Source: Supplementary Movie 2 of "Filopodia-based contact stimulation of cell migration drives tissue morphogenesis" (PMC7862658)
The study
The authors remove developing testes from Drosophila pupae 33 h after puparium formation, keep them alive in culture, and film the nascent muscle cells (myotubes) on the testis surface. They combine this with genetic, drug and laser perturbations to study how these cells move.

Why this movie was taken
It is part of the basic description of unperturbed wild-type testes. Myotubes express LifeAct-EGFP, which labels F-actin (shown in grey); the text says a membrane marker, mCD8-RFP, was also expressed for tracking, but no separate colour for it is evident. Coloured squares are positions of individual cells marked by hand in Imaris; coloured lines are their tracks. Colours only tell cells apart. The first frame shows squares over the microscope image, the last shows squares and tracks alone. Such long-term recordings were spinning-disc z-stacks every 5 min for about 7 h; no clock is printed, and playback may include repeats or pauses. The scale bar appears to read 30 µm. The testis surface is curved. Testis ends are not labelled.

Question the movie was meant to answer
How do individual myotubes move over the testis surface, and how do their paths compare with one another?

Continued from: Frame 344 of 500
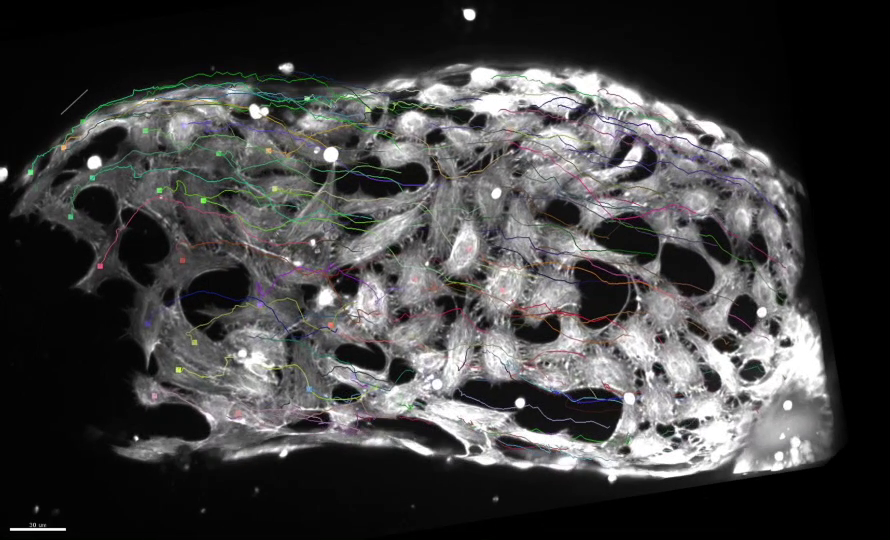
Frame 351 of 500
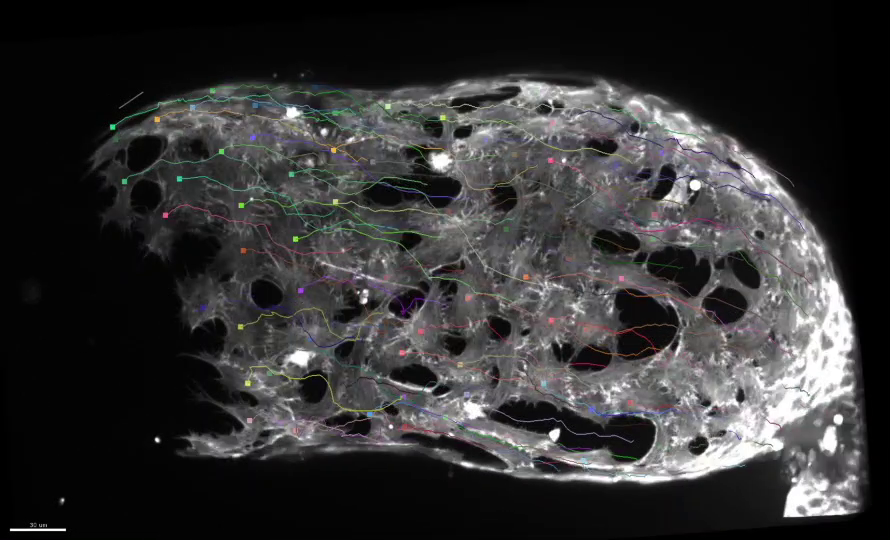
The myotubes are not retreating toward the base; the recording is almost certainly running backward. The collapsed LifeAct-positive body lengthens through a spindle into the long oblique strand, exactly reversing the sequence I described earlier, while the front withdraws along its own tracks and the bright reserve beside the base refills.

Read in forward time, the replay supports spreading of the sheet as its reserve thins. Rear myotubes start as flat, overlapping-looking cells with dense spiky contacts, then become rounder and separated by more small gaps, while LifeAct brightens over the whole sheet rather than in these cells alone. The large arc-rimmed gap and the neighbouring three-armed bridge already exist at the earlier stage, so smooth, actin-rich edges can last for much of the migration while nearby cells rearrange.

Markers reappear on rear tracks as the LifeAct signal dims, so bright myotubes had been covering them. The rear cells were followed all along, and their paths can be compared directly with those at the front.

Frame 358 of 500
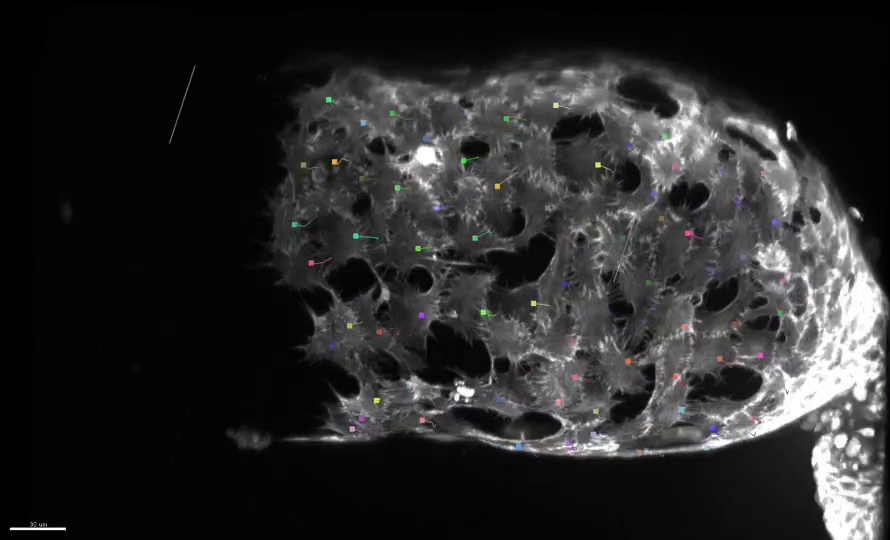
The recording keeps running backward almost to the start of migration, and the tracks shrink to stubs. In forward time, this early phase moves front and rear myotubes together: several marked front cells advance about 60 to 80 µm, and at least one cell that starts near the base covers about 70 µm, with organ drift and rolling included. The front-rear difference I described therefore belongs to the later phase and does not mean that rear cells are poor migrators.

That basal cell starts on the base side of the large arc-rimmed gap and passes along its rim to the front side, while the gap itself advances less. Cells thus travel past some gaps instead of only carrying them along.

The three-armed bridge is not a starting structure: neighbouring small holes enlarge and the broad tissue between them thins into arms, probably as departing cells pull on shared contacts. The lower flank also rolls into view, exaggerating some gap growth.

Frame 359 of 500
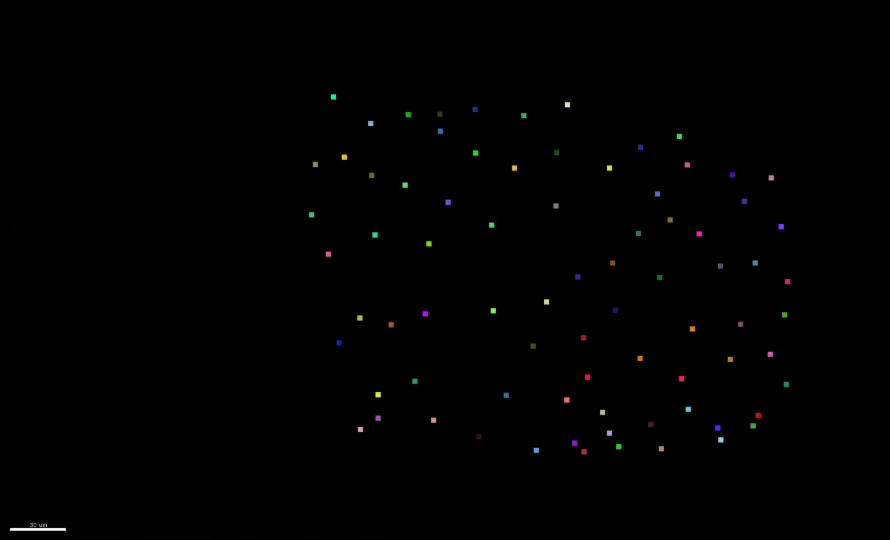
The myotubes are shown at or very near their starting positions. The tissue image has been switched off, so the loss of LifeAct signal does not mean the cells have gone. Markers keep their arrangement while stepping only about 2 to 5 µm toward the base, back along their short tracks, which completes the return to the start. That step is small and probably includes some organ drift.

The marked cells, from front to rear, are spaced mostly one broad cell apart, with empty patches where the larger gaps lay. They look closest along the lower profile, where the curved surface is seen edge-on. Few or no marked cells lie in the bright, crowded zone beside the base. The tracks therefore mainly sample myotubes already spread on the testis. My idea of a reserve thinning out rests on the LifeAct image, and these paths cannot measure how fast cells leave it.

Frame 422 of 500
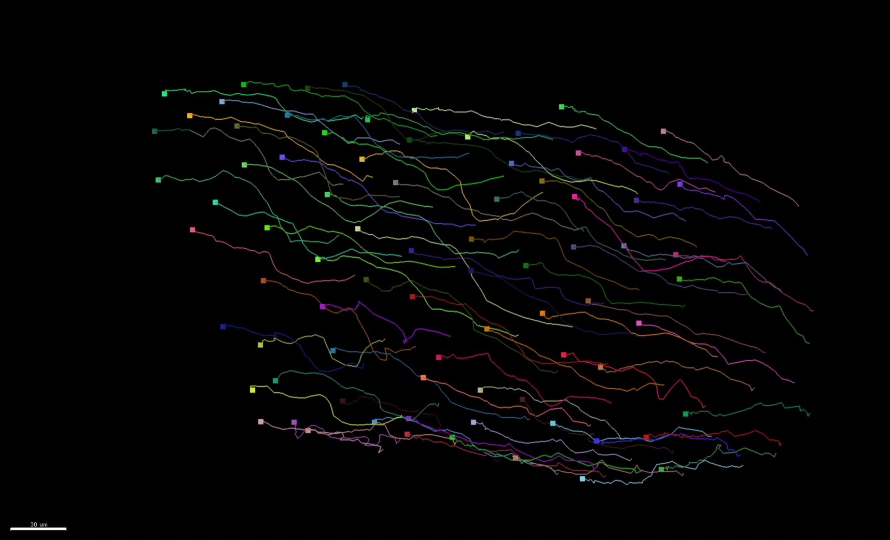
The myotubes replay their migration in forward time, now as paths alone: nearly all head away from the base, neighbours run side by side, and the marked cells largely keep their order. Pace differs by place and phase. Rear cells near the upper flank set off about as fast as the front, then drop to roughly half speed, while upper-flank leaders slow only slightly and cover about 95 to 105 µm along their paths, against roughly 45 to 85 µm for lower-front cells. Leaders probably keep free space to enter while followers are held back by neighbours, and this stretches and slants the sheet.

Many paths share one upward bend midway, so organ rolling, not steering, is its likely cause. The track origins, which should stay fixed, slip about 15 µm back toward the base and about as far toward the lower flank, so the viewpoint swings too and apparent advance understates the paths. Some turns belong to single cells: one interior path dips and recovers, and several lower-front cells dither or veer before advancing. Rear paths are mostly long and smooth, so cells near the base did migrate rather than jostle in place.

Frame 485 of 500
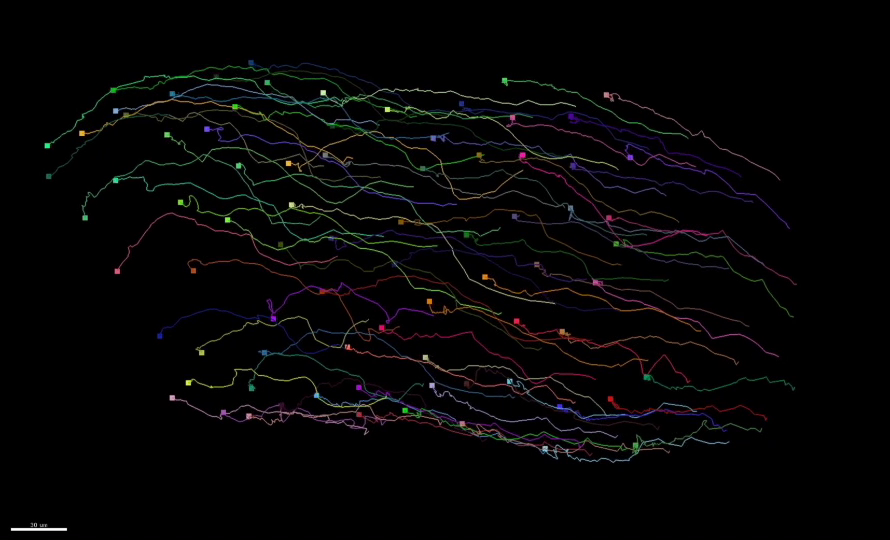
The myotubes split into two behaviours late in the recording: leaders keep advancing while many middle and rear cells settle. After an early push of roughly 15 to 25 µm, many rear cells gain little beyond the shift of the track origins, and small knots form at the ends of many long, smooth paths. They have probably exchanged persistent migration for local back-and-forth shifting, held by neighbours with no free space ahead. Failing culture alone fits poorly, because upper-flank leaders still move on, ending roughly 45 to 55 µm further along their own paths, but they slow as well, so it could contribute.

The leaders' paths now hook toward the testis's midline, while the lowest front paths stay much straighter and rear paths show no such bend. Whole-organ rolling would bend them more widely, so the upper leaders are probably following the surface as it rounds toward the free end, though local bending of the organ or sideways steering could contribute. Lengthwise order is still largely kept as the sheet stretches.

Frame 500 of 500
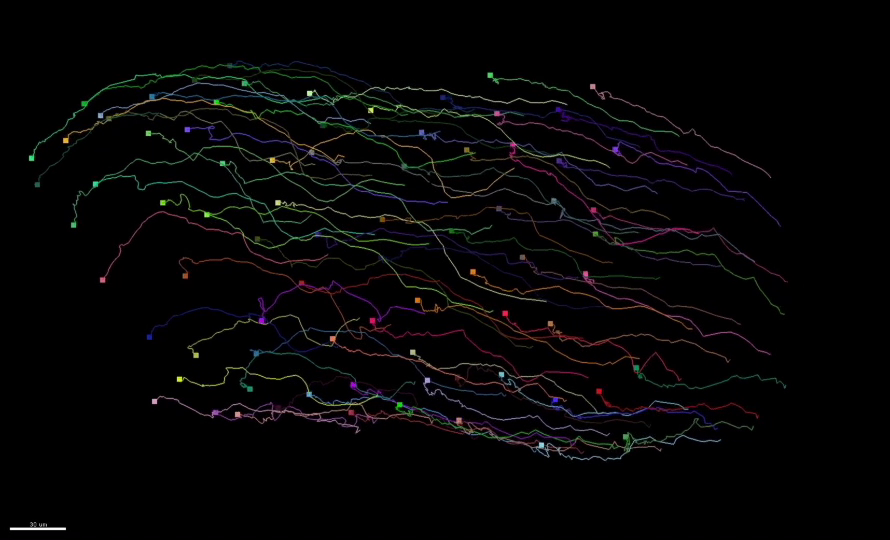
The myotubes end in the same split state: upper-flank leaders still creep forward while most others gain little. The track origins themselves shift about 5 µm, so that much apparent advance is not migration. Beyond it, most upper leaders and the cells just behind them gain roughly 5 to 8 µm, whereas several lower-front cells hardly move or slip slightly back. Free space ahead therefore does not guarantee advance; perhaps adhesion, matrix or neighbour tension differs between flanks.

The track origins now lie back on the starting positions of the markers, so the swing of the viewpoint has cancelled out. Start to finish, upper-flank leaders have moved about 115 to 150 µm, upper rear cells about 95 to 115 µm and lower-front cells about 70 to 105 µm, organ drift included. Leaders still curve toward the midline, but many rear cells shift slightly the opposite way. Slight tilting of the organ probably adds to the hook, so I leaned too strongly on leaders following its surface.

The finished paths mostly run side by side and keep their lengthwise order, yet differ in length and include private kinks and knots. That fits individually motile cells, probably coordinated through contacts, rather than a rigid sheet, though tracks alone cannot show the adhesion or protrusions responsible.

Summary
The myotubes cover the testis as a thin, perforated, contact-linked layer and migrate from its crowded, LifeAct-bright end, probably the base, toward free space. Frames 1-73 turn the starting sheet through one full revolution; only one side of the organ was imaged, so half of each turn is a mirror view from inside. Migration plays forward from frame 74 to 278. The image advances 84 times there, which at 5 min per stack makes the whole 7 h: frame 122 is about 100 min in, 185 nearly 4 h, 248 about 6 h. Front and rear cells first advance together. By frame 185 upper-flank leaders have pulled ahead, and by 248 many rear cells have slowed, so the sheet stretches while the bright basal zone thins. Gaps open, narrow and are passed by cells; some keep smooth, actin-rich rims, while spiky protrusions link neighbours elsewhere. Frames 279-344 turn the late sheet through a second revolution, about 345-358 run backward, and the rest replay paths alone. By 485-500 upper leaders creep on while most others gain little. Probably protrusion and neighbour contact together keep the cells motile yet cohesive, but neither was perturbed here.

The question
Individual myotubes move along the curved surface, nearly all away from the base, on paths that mostly run side by side and keep their lengthwise order. The paths differ in length, timing and detail: upper-flank leaders go furthest (about 115-150 µm), upper rear cells about 95-115 µm and lower-front cells about 70-105 µm. Everyone moves fastest early; many rear cells then settle into small knots. Private kinks and veers show that cells are not carried as a rigid block. The movie answers this partly: direction and similarity are clear, but the organ itself slides perhaps 20-40 µm the same way and rolls, which lengthens and bends all paths, the viewpoint swings during the replay, projection foreshortens paths at the flanks, and one side of one testis was tracked. Frames 122, 351 and 422-500 show it best.

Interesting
First, cells pass some gaps instead of carrying them along: a basal cell skirts the large arc-rimmed gap, which persists (frames 122 and 351). The smooth rim may be a tension-bearing actin structure. The passage is fairly certain, the tension a guess. Cutting the rim and measuring recoil, with myosin imaging, would test it.

Second, rear cells migrate early, then settle while upper leaders continue more slowly (frames 422-500). Neighbours may restrain cells lacking free space, though lower-front cells also stall. The slowing is fairly certain, its cause uncertain. Drift-corrected tracking on the unrolled surface, combined with ablating cells ahead of settled ones, would separate confinement from lost motility or culture decline.

Third, one strand-like cell shortens into a compact, LifeAct-bright body over about an hour, with the last rounding within about 20 min (frames 248-278). It may have lost anchorage, died or left the layer. The collapse is clear, but it is a single event and the cause is open. Membrane, adhesion and caspase reporters would distinguish these.

